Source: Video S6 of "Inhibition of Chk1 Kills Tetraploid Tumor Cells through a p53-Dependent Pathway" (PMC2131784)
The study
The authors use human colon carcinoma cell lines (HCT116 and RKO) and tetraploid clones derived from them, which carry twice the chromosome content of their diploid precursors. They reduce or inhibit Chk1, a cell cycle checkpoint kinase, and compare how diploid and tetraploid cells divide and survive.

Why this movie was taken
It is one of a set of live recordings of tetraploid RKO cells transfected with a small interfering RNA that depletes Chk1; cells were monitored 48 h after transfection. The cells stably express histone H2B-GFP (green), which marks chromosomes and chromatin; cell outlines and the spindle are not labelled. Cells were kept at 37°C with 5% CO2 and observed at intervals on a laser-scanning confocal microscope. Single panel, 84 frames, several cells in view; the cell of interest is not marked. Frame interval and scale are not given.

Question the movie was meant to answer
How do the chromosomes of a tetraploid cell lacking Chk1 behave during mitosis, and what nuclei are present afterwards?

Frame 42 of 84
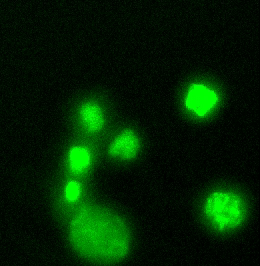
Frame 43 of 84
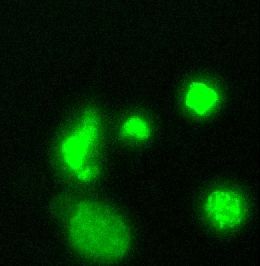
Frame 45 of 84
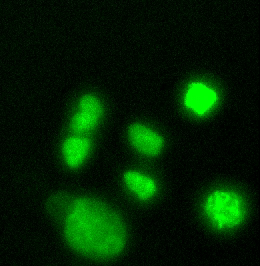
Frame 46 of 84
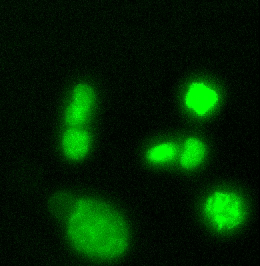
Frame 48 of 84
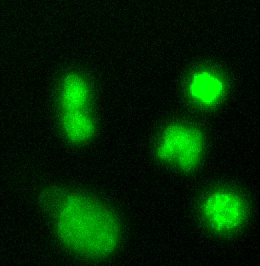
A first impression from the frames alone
Four nuclei with similar chromatin shares, as in a reductive four-way division. Frames: the four bodies are similar in size. My earlier estimate was about 23-28% of combined H2B-GFP signal each, with a total near that of the parent nucleus. Known: a replicated tetraploid cell holds eight haploid DNA equivalents, so four equal shares would give each nucleus roughly an unreplicated diploid amount. Inference: loss of Chk1 might let some tetraploid cells reduce their nuclear ploidy by a near-balanced tetrapolar mitosis. Equal bulk does not mean balanced karyotype, and focus and saturation limit the estimate.

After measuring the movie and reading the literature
Four near-equal nuclei, probably in two paired groups
One Chk1-depleted tetraploid tumour cell split its chromosomes into four nuclei of roughly equal bulk, but blind sorting of chromosomes would often give the same result, and the nuclei then stayed together two by two, so the movie does not show cells returning to a normal chromosome number.

The claim that matters most cannot be tested here: there is no karyotype, absolute DNA, spindle or membrane signal, so the movie cannot show a reductive division. What it shows, in one cell, is narrower.

After an aberrant mitosis the central cell leaves four main nuclei of similar chromatin content. In the five frames where all four separate best (45-47, 57, 58) each holds about 22-28% of the combined H2B-GFP signal, or 20-29% over three thresholds; frame 75 is less even. The total matches or slightly exceeds the parent. The same measurement gives near halves in S3 and S4, 41/59 in one frame of S5, and 36/36/29% in the tripolar S7, so it can see imbalance. Two of the nuclei are lobed, without good evidence for a fifth. Frames 42-43, which the first reader included, are too blurred and saturated for shares.

Equal bulk is what chance often gives. With an assumed 92 replicated chromosomes, random delivery of sisters to four poles keeps all four nuclei within 22-29% in 41-50% of simulated divisions; none of 4,000 produced an exactly disomic nucleus. The paper also reports that Chk1 depletion drives tetraploid cells into mitosis below 8N, so the eight-genome arithmetic is unproven for this parent.

From frame 44 on the nuclei stay as a left and a right pair holding 52.5% and 47.5% in 37 measured frames. The left pair never separates and the right pair only briefly. Two binucleate cells would fit, so content per cell need not have fallen. Against that, the two groups touch in frames 57-59, so one multinucleate cell is also possible. A roughly two-way division with nuclear lobing would give stable pairs too; the scattered bodies of frames 37-42 favour four-way segregation, but no spindle is labelled.

The cell is already in print: Fig. 2B row III shows the four bodies at 115' and 135', although the caption and S6 legend describe a binucleated cell. Shares are not plotted; Figs 1 and 3 and S2 do not show this division. Gisselsson and colleagues measured 16-34% per pole in tetrapolar divisions, with near-random chromatid allotment, and ploidy reduction by multipolar mitosis is an established proposal. None of five other movies opened shows a second four-way division. What is left as new is one set of shares in one Chk1-depleted RKO cell; no role for Chk1 follows from it.

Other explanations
(a) Ordered reduction into four near-diploid nuclei: about 3%. For: quarter shares. Against: random sorting gives the same; premature mitosis below 8N rises to 36% from 12% in Chk1-depleted tetraploids (Fig. 2E), so this parent may not have held 8N; no chromosome identity. (b) Roughly bipolar or V-shaped segregation into two masses, each reforming as two lobed nuclei: about 25%. For: bar-shaped plate, 52:48 group split like S3 and S4, stable pairs, lobed nuclei. Against: scattered bodies in frames 37-42, three in one column and one apart in frame 42. (c) Four separate daughter cells lying in pairs: about 5%. Against: pairing through about 40 frames while the groups move. (d) Segmentation artefact making shares equal: about 2%. Against: stable over thresholds, and the method returns unequal splits in S7 and S5. Cell number is a separate question: the S6 legend's one single binucleated cell does not match four bodies, but a single shared cytoplasm is not excluded.

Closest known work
Nearest: PMC2289843 (Gisselsson 2008; passages opened). Tetrapolar ana-telophases held 16-34% of DNA per pole, bipolar about 50%; FISH showed near-binomial chromatid allotment, nullisomy in 48% (10/21) of tetrasomic/tetrapolar divisions, and 2-2-2-2 among the commonest patterns (19%). Same: four-way split, shares inside its range. Differs: WiT49, SW480 and HEK293, no Chk1 depletion. What is left as new: only the measured shares of this one Chk1-depleted RKO cell and their 52:48 grouping in interphase. PMC2131784 (source; opened): same cell pictured. PMC3208627 (passages opened): multipolar mitosis and tetrapolar spindles in tetraploid cells filmed with H2B, p53-dependent. PMC11199982 (passages opened): multipolar mitosis as a proposed ploidy-reductive route with mostly non-viable aneuploid progeny. PMC6721694 (passages opened): cites tri- and tetrapolar division of binuclear HeLa cells into three or four daughters. PMC2636893 (only the search opening seen): ploidy reduction in fusion hepatocytes.

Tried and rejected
Shares from frames 40, 42 and 43: bodies merge with a neighbour, or focus and saturation vary. A fifth nucleus in the left chain: no trough within the upper body. Comparing brightness across movies for absolute ploidy: gain, expression and scale may differ. S1: overlay on transmitted light, not quantifiable. S4 frames 68-76 at these thresholds merge one daughter with a bright dying neighbour; only frame 77 was usable.

